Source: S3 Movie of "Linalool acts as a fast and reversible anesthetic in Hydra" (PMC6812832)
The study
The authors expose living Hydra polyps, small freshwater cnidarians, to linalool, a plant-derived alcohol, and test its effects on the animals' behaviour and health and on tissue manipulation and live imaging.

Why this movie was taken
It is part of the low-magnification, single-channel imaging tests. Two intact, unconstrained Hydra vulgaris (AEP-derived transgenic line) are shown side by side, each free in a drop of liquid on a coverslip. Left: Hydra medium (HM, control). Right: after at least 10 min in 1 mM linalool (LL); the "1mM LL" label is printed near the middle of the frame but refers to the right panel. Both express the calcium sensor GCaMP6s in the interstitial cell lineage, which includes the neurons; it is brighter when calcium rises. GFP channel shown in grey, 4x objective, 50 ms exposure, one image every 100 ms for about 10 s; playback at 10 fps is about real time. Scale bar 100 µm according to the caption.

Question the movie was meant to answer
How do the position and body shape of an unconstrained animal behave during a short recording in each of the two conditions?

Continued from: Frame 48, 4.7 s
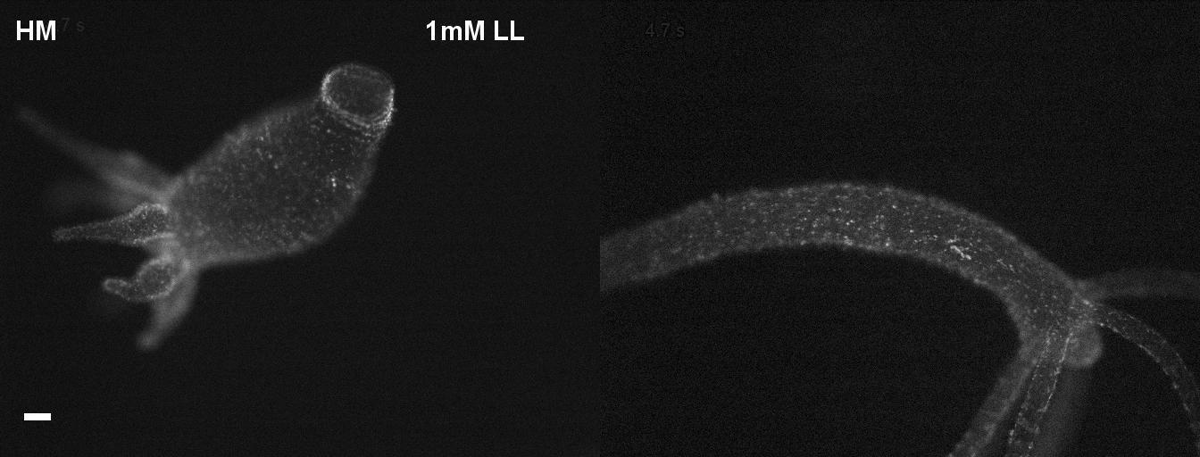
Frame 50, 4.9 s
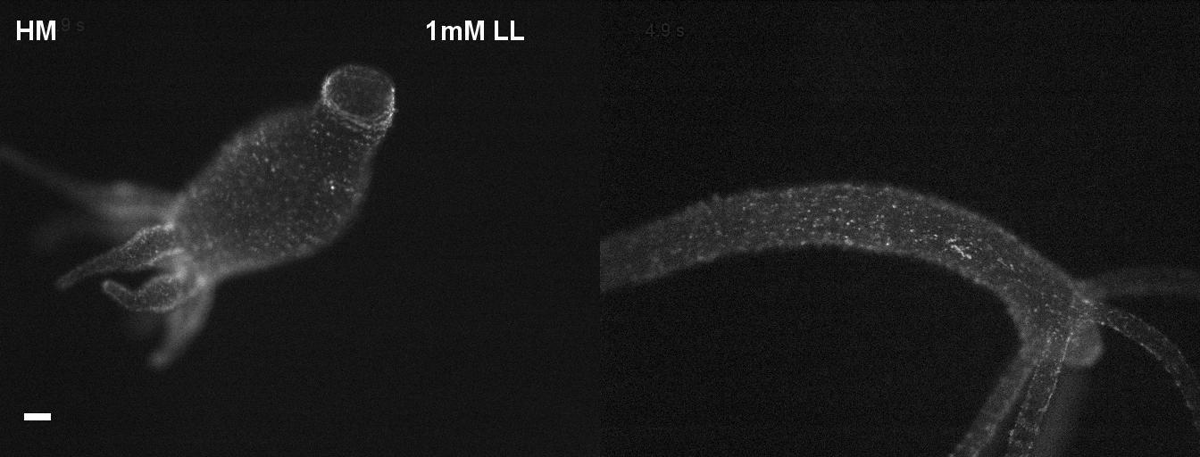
The control polyp has stopped shortening and now pivots around its nearly fixed foot, carrying the crown roughly 60–80 µm sideways over 0.2 s. The distance from foot to head holds or grows slightly, so the contraction appears to have paused or begun to relax. The column narrows just below the foot rim, giving it a flask shape. Circular myonemes squeezing there could do this by moving gut fluid headward, although a small roll would also change the outline.

The tentacles respond differently. One swings through roughly 180–200 µm at its tip, faster than its base moves, so it probably bends as well as being carried along. Its hooked neighbour keeps its tip almost in place while its base moves away, which opens the hook. That fits a tip held by contact or drag, without requiring active extension.

The bright paired column puncta persist, favouring stable expression or clustered cells over a brief calcium transient. The linalool-treated polyp remains still.

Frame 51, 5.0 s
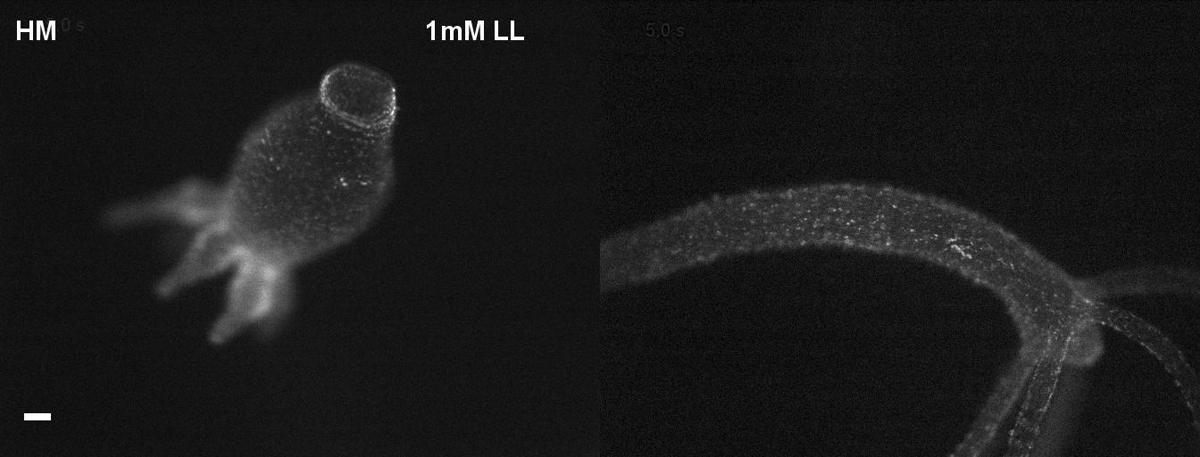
The control polyp resumes shortening after its brief pause, and its tentacles now shorten with the column. In 0.1 s the crown moves roughly 200 µm, across the axis and toward the foot, while the foot rim stays almost fixed. The column loses about a sixth of its length and its middle widens by about an eighth, rounding from a flask into an egg. This widening is about what a tube of constant volume needs, so lengthwise myonemes have probably fired another contraction pulse, about 0.7 s after the one at 4.3 s. Stepwise shortening of this kind is known from spontaneous Hydra contractions (PMC10396340). The long tentacle that ran out of the field now ends well inside it, and its neighbour loses about a third of its visible length, so tentacle muscle probably joins in. The whole crown blurs while the foot rim stays sharp, so the head has also tilted in depth and exaggerates the loss in the tentacles.

The GCaMP6s brightening at the tentacle bases fits thickened, overlapping tissue: the light from the whole animal is unchanged, only gathered into a smaller area. The paired column puncta now form a short row, possibly by rolling or movement during exposure. The linalool-treated polyp remains still.

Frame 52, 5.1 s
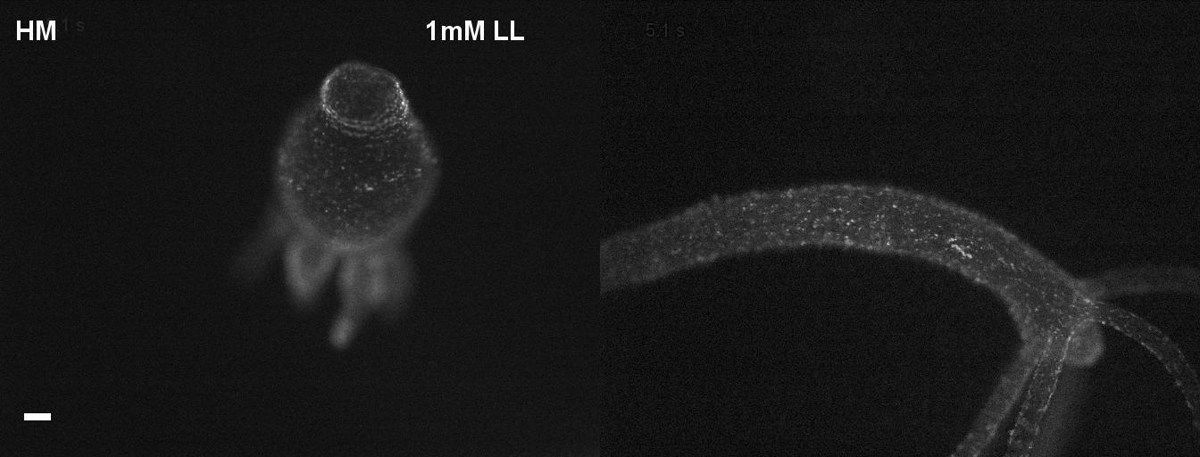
The control polyp keeps contracting as it swings its head end around the nearly fixed foot, until the column hangs almost straight below it. The crown moves roughly 300–350 µm in 0.1 s while the foot rim shifts only about 10 µm, and the column puncta between them move by an intermediate amount, as in a pivot. The visible column loses another seventh of its length and widens by about 7%, as lengthwise myonemes shortening against trapped gut fluid should make it do. Together with the previous step it is nearly 30% shorter and about 20% wider. Simple tilt would shorten the view without widening the tube, so contraction probably explains most of the change in the column. The head end does tilt as well: the tentacles blur, dim and partly disappear behind the column while foot-end puncta stay sharp. Contraction with axial rotation, ending in a new direction, is known in attached Hydra (PMC10396340). Unequal lengthwise tone around the column would give the swing, though fluid motion may add to it.

The GCaMP6s brightening at the tentacle bases has gone and the total light falls by about a third, consistent with the crown dropping out of focus; no flash accompanies the pulse.

The linalool-treated polyp remains still.

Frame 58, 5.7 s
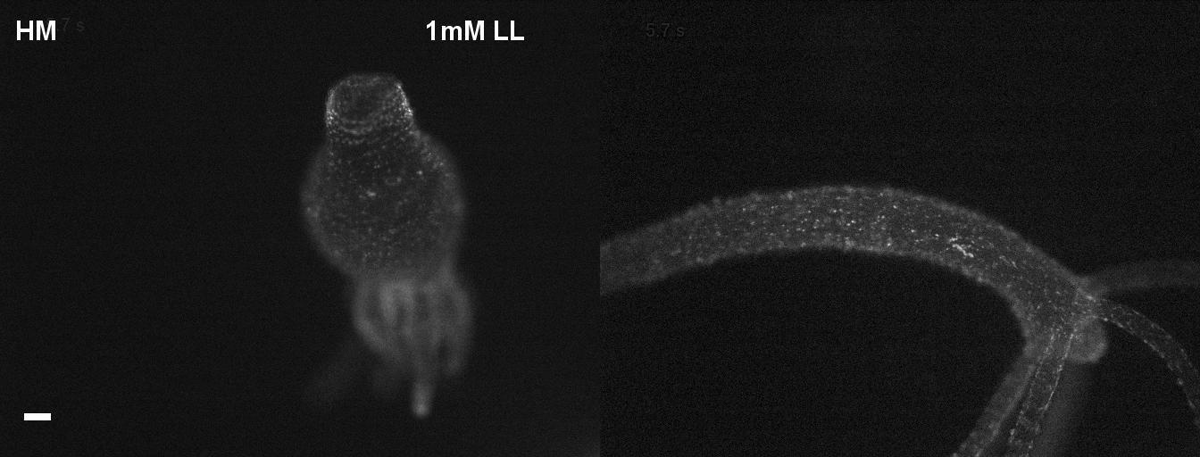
The control polyp begins to re-extend slowly after the double contraction while its head end drifts sideways beneath the foot. The tentacles emerge quickly in the first 0.1 s, then lengthen steadily, so that the farthest tip ends about 270 µm farther from the foot, while the foot rim shifts only about 40 µm. The visible column grows by about a sixth. Its widest part narrows by only about 3%, but the region behind the foot rim draws out into a cone and its stacked rows of puncta spread apart. Together these leave the column's estimated volume nearly unchanged. Lengthwise myonemes letting go around the gut fluid would do this, most strongly near the foot, so real relaxation probably explains much of the lengthening, with some tilt back toward the viewing plane.

Slow lengthening after sudden shortening is the expected rhythm, since re-extension after a Hydra contraction is known to be slow and to go in a random direction (PMC10396340). The crown also bends off the column's axis, which uneven lengthwise tone could cause, though fluid motion could carry it too.

The short row of GCaMP6s puncta breaks up and dims while one bright punctum persists; changing focus explains that as well as a calcium fall would. The linalool-treated polyp holds its posture, its head creeping about 10 µm.

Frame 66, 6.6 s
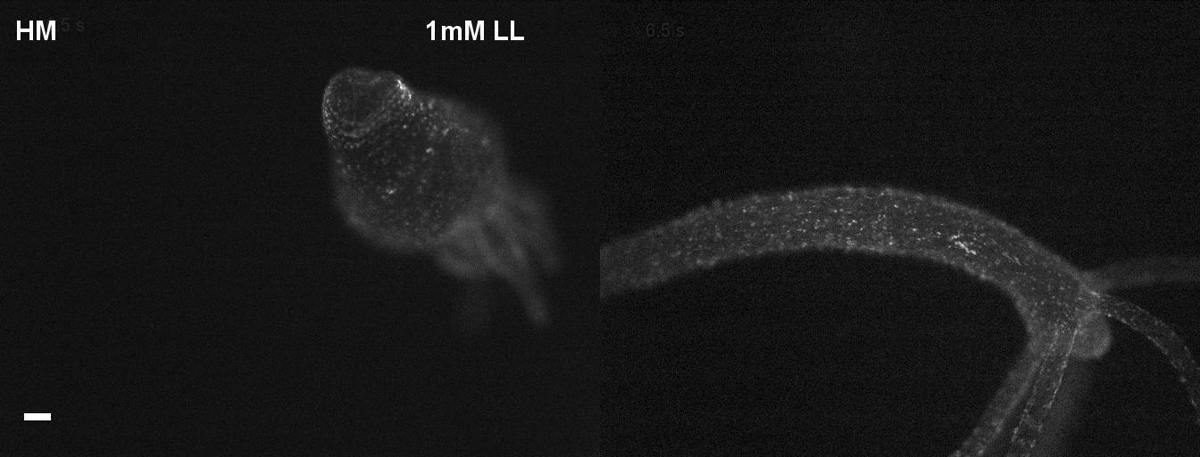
The control polyp fires another sudden contraction, then swings its head end sideways around its nearly fixed foot. It keeps extending until 5.8 s. Then, within 0.1 s, the column loses about an eighth of its length and widens by about 8%, and every tentacle visibly shortens, so that the farthest tip ends about 380 µm nearer the foot. Matched shortening and widening fit lengthwise myonemes contracting around a constant volume of gut fluid, in both column and tentacles. Some tilt adds to it, because the blurred tentacle bases now overlap the column. This is the third such event, after those at 4.3 and 5.0–5.1 s, so the animal appears to contract in repeated steps about 0.8 s apart with slow recovery between them. A burst driven by contraction-burst neurons is the likely cause, but the movie does not show those neurons firing.

The crown then swings steadily for the rest of the interval while the tentacles lengthen again. Tissue bunches beside the foot rim on the inner side of the bend, consistent with stronger lengthwise tone there, although fluid-driven pivoting would fold it too.

The two bright column puncta keep their spacing and brightness as they rotate with the tissue, and the animal's total light does not rise at the pulse, so no GCaMP6s flash is detected. The linalool-treated polyp holds its posture, its head creeping about 20 µm.

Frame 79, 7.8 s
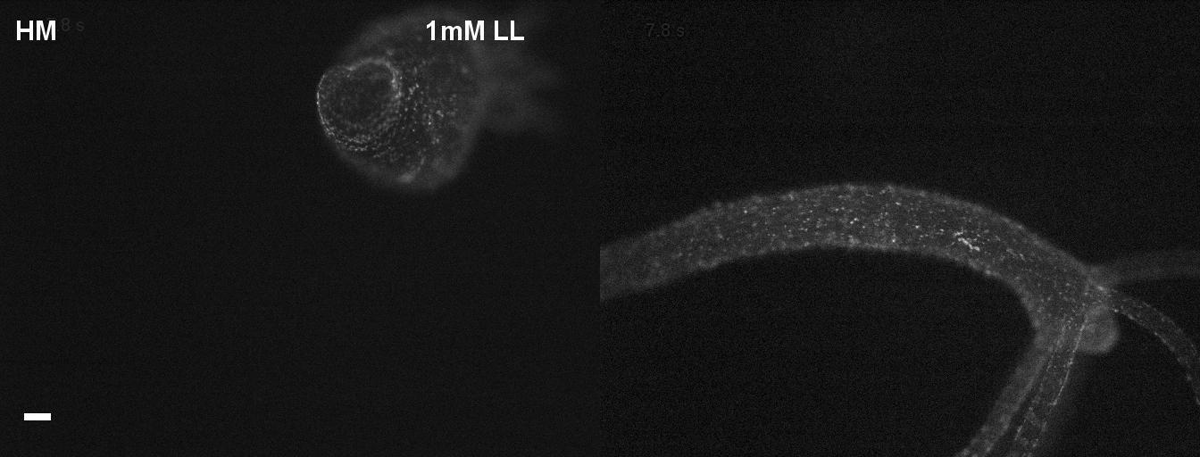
The control polyp contracts in two more sudden steps while its head end swings around the nearly fixed foot and the column turns toward an end-on view. At about 6.7 s the farthest tentacle tip is pulled roughly 330 µm closer to the foot within 0.1 s, and the column widens by about 6%. The tentacles then reach outward slowly until 7.4 s. At 7.5 s they snap back again by at least 170 µm, just as the foot face opens into a complete ring. The 0.8 s spacing continues the rhythm of the earlier pulses, so repeated lengthwise contraction in column and tentacles is the likeliest driver. Because the column now points partly along the line of sight and the crown is blurred, tilt probably exaggerates both retreats. Unequal lengthwise tone could steer the swing, though fluid-driven pivoting remains possible.

The bright bunched tissue on the inner rim persists to 7.4 s, then opens into the smooth ring, which favours a fold over a calcium rise. One bright column punctum moves far less than the crown and ends blurred at the flank, so the body probably also rolls, and its dimming need not mean falling calcium.

The linalool-treated polyp keeps its posture, with about 30 µm of slow shift at the head and no GCaMP6s flash.

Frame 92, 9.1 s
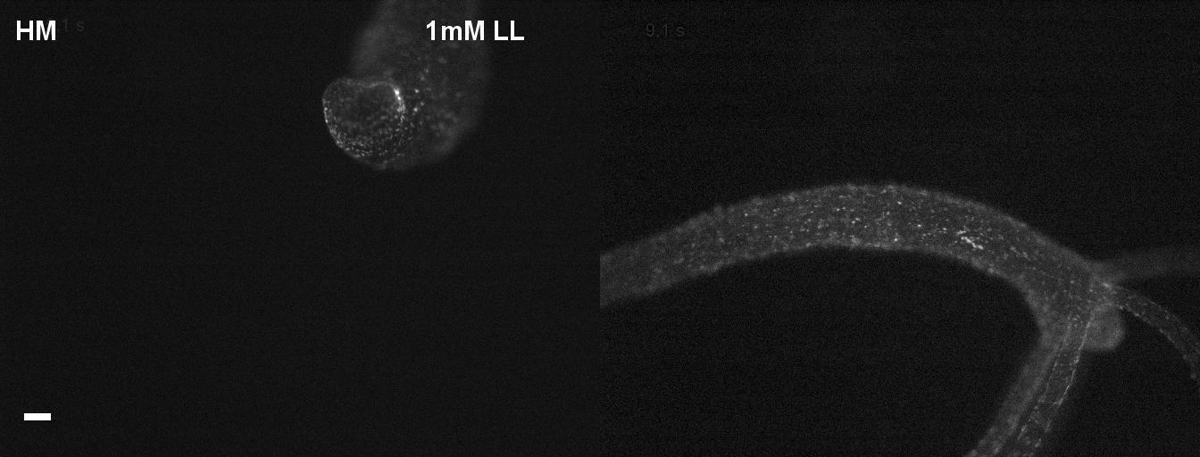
The control polyp keeps swinging its head end around a nearly fixed foot, now carrying the crown and tentacles out of the field. Its blurred tentacles sweep away steadily until about 8.4 s, and the outer flank follows while the foot rim barely shifts. At about 8.8 s the foot end changes in one quick step: its rim shifts by a few tens of micrometres, turns and dents within 0.1 s, and more of the column swings into view beside it. This resembles the earlier sudden pulses, but with the crown out of view, extension and contraction cannot be separated. The shift also suggests that the foot is not rigidly held.

The foot rim dents and flattens on the side toward the swing, as compression inside a bend would produce; asymmetric lengthwise tone or fluid-driven pivoting could cause it. A bright GCaMP6s spot appears at the end of this dent with the step and persists at 9.1 s. Folded, stacked cells explain it best, though a local calcium rise is possible.

The linalool-treated polyp keeps its column curve, but its two lower tentacles, which have been drawing together for several seconds, come to overlap. It is therefore strongly quieted rather than motionless, although passive drift could account for this.

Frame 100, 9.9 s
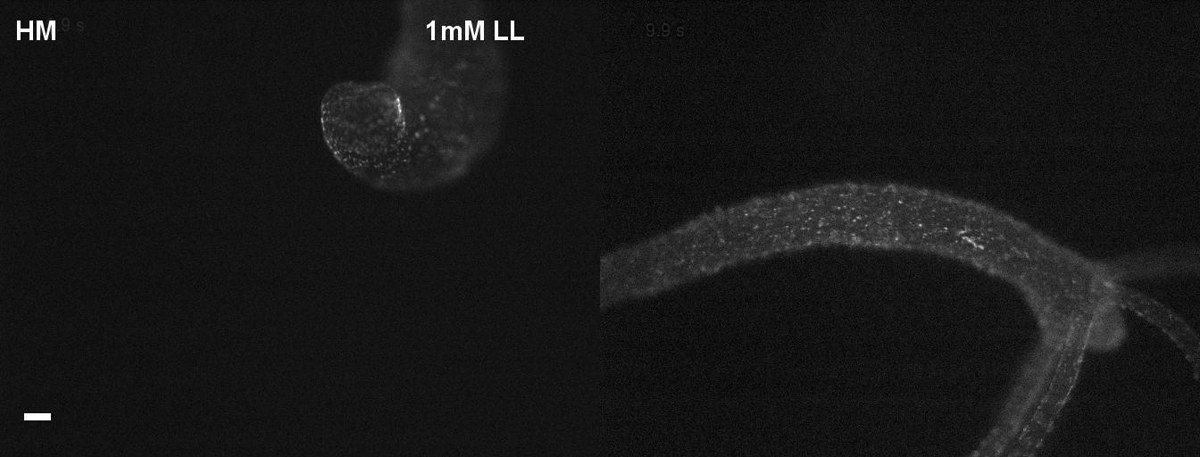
The control polyp tightens its hook, swinging its column farther around a nearly fixed foot rim. Its outer bend moves roughly 70–80 µm outward, mostly around 9.3 s and then slowly. The inner flank moves over 100 µm, so the visible column narrows by about 15%. Circular myonemes squeezing while lengthwise ones relax could slim it, but the column is blurred and the crown out of view, so tilt or roll may contribute.

The bright GCaMP6s spot at the foot-rim dent draws out into a line along the inner edge and persists without flashing. That supports compressed, stacked cells in a fold over a local calcium rise, though a sustained rise remains possible.

The linalool-treated polyp keeps its column curve and clustered puncta, with at most a slight further shift of the lower tentacles. Over the ten seconds, one animal kept moving while the other held its posture. This fits strong quieting by linalool, but one animal per condition cannot establish it, nor whether nerve or muscle is affected.

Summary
Hydra moves by setting lengthwise ectodermal myonemes against circular endodermal ones around a fluid-filled gut, coordinated by its nerve net. The control polyp began squat and contracted at 0.0 s. It opened into a hook by 2.0 s and a long, slim column by 4.2 s, while some tentacles seemed to hold and then slip. Visible column length roughly tripled, from about 0.55 to 1.7 mm, and the column slimmed as it grew, so much of this is probably real extension plus some unrolling into view. It then contracted in sudden steps at 4.3, 5.0–5.1, 5.9, 6.7 and 7.5 s, each taking 0.1–0.2 s, with slow recovery between most of them. By 5.1 s it was an egg about 0.7 mm long. Shortening came with matching widening at constant volume, at least up to 5.9 s, which fits lengthwise contraction; tilt exaggerates the later steps. Stepwise shortening with rotation about the foot is typical of spontaneous Hydra contractions (PMC10396340), and blue excitation light is known to raise contraction rate (PMC8324302). The head end meanwhile swung around a nearly fixed foot until the crown left the field.

The linalool-treated polyp stayed extended and curved without any sudden step. From 0.0 to 9.9 s its head crept about 175 µm, and its lower tentacles slowly drew together. No GCaMP6s flash was clear in either animal; the best candidate is the control foot rim at 4.3 s.

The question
The movie answers this clearly for these two animals, but only partly for the conditions. The control polyp changed both place and shape, from barrel (0.0 s) to hook (2.0 s), long column (4.2 s), contracted egg (5.1 s) and hook without a visible crown (9.9 s). The linalool-treated polyp kept one extended, gently curved posture through the same frames, with only slow creep and tentacle displacement. Its foot and some tentacle tips lie outside the field, so movement there is unseen. With one animal each, different starting postures and no recording before treatment, the contrast fits strong quieting by linalool but cannot prove it or separate nerve from muscle effects. The study's companion movies help: in 1 mM linalool even nerve-free polyps fail to contract when pinched, and an epithelial calcium signal stays at the pinch instead of spreading. Linalool therefore probably does not act through nerves alone.

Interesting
1. The linalool-treated polyp seems to lengthen slowly: distances between landmarks along its column grow by about 6–9% in every stretch measured. Residual muscle relaxation could do this, as could the column turning flatter to view (moderate confidence in the change, low in the cause). Tracking puncta in three dimensions, beside a freely floating bead, would separate stretch from drift.

2. The elongated cluster near the treated head keeps its shape, and its brightness drifts only slowly down, by about a tenth. It could be a nest of interstitial cells or nematoblasts, or cells with sustained high calcium. I am fairly sure it persists but unsure of its identity. Confocal imaging with cell-type markers and a calcium-insensitive reference protein would test this.

3. The control foot rim brightened by about 80% at the 4.3 s contraction and faded by about a fifth over the next 0.4 s while nearby puncta stayed sharp. Neurons ringing the lower column are known to flash with contraction pulses (PMC8324302), so this may be their calcium signal. However, the rim also turned and packed together, and no comparable flash came with the later pulses (low to moderate confidence). The bright line at the dent (9.9 s) is better explained by folding. Imaging GCaMP6s with a reference protein through a contraction would decide.

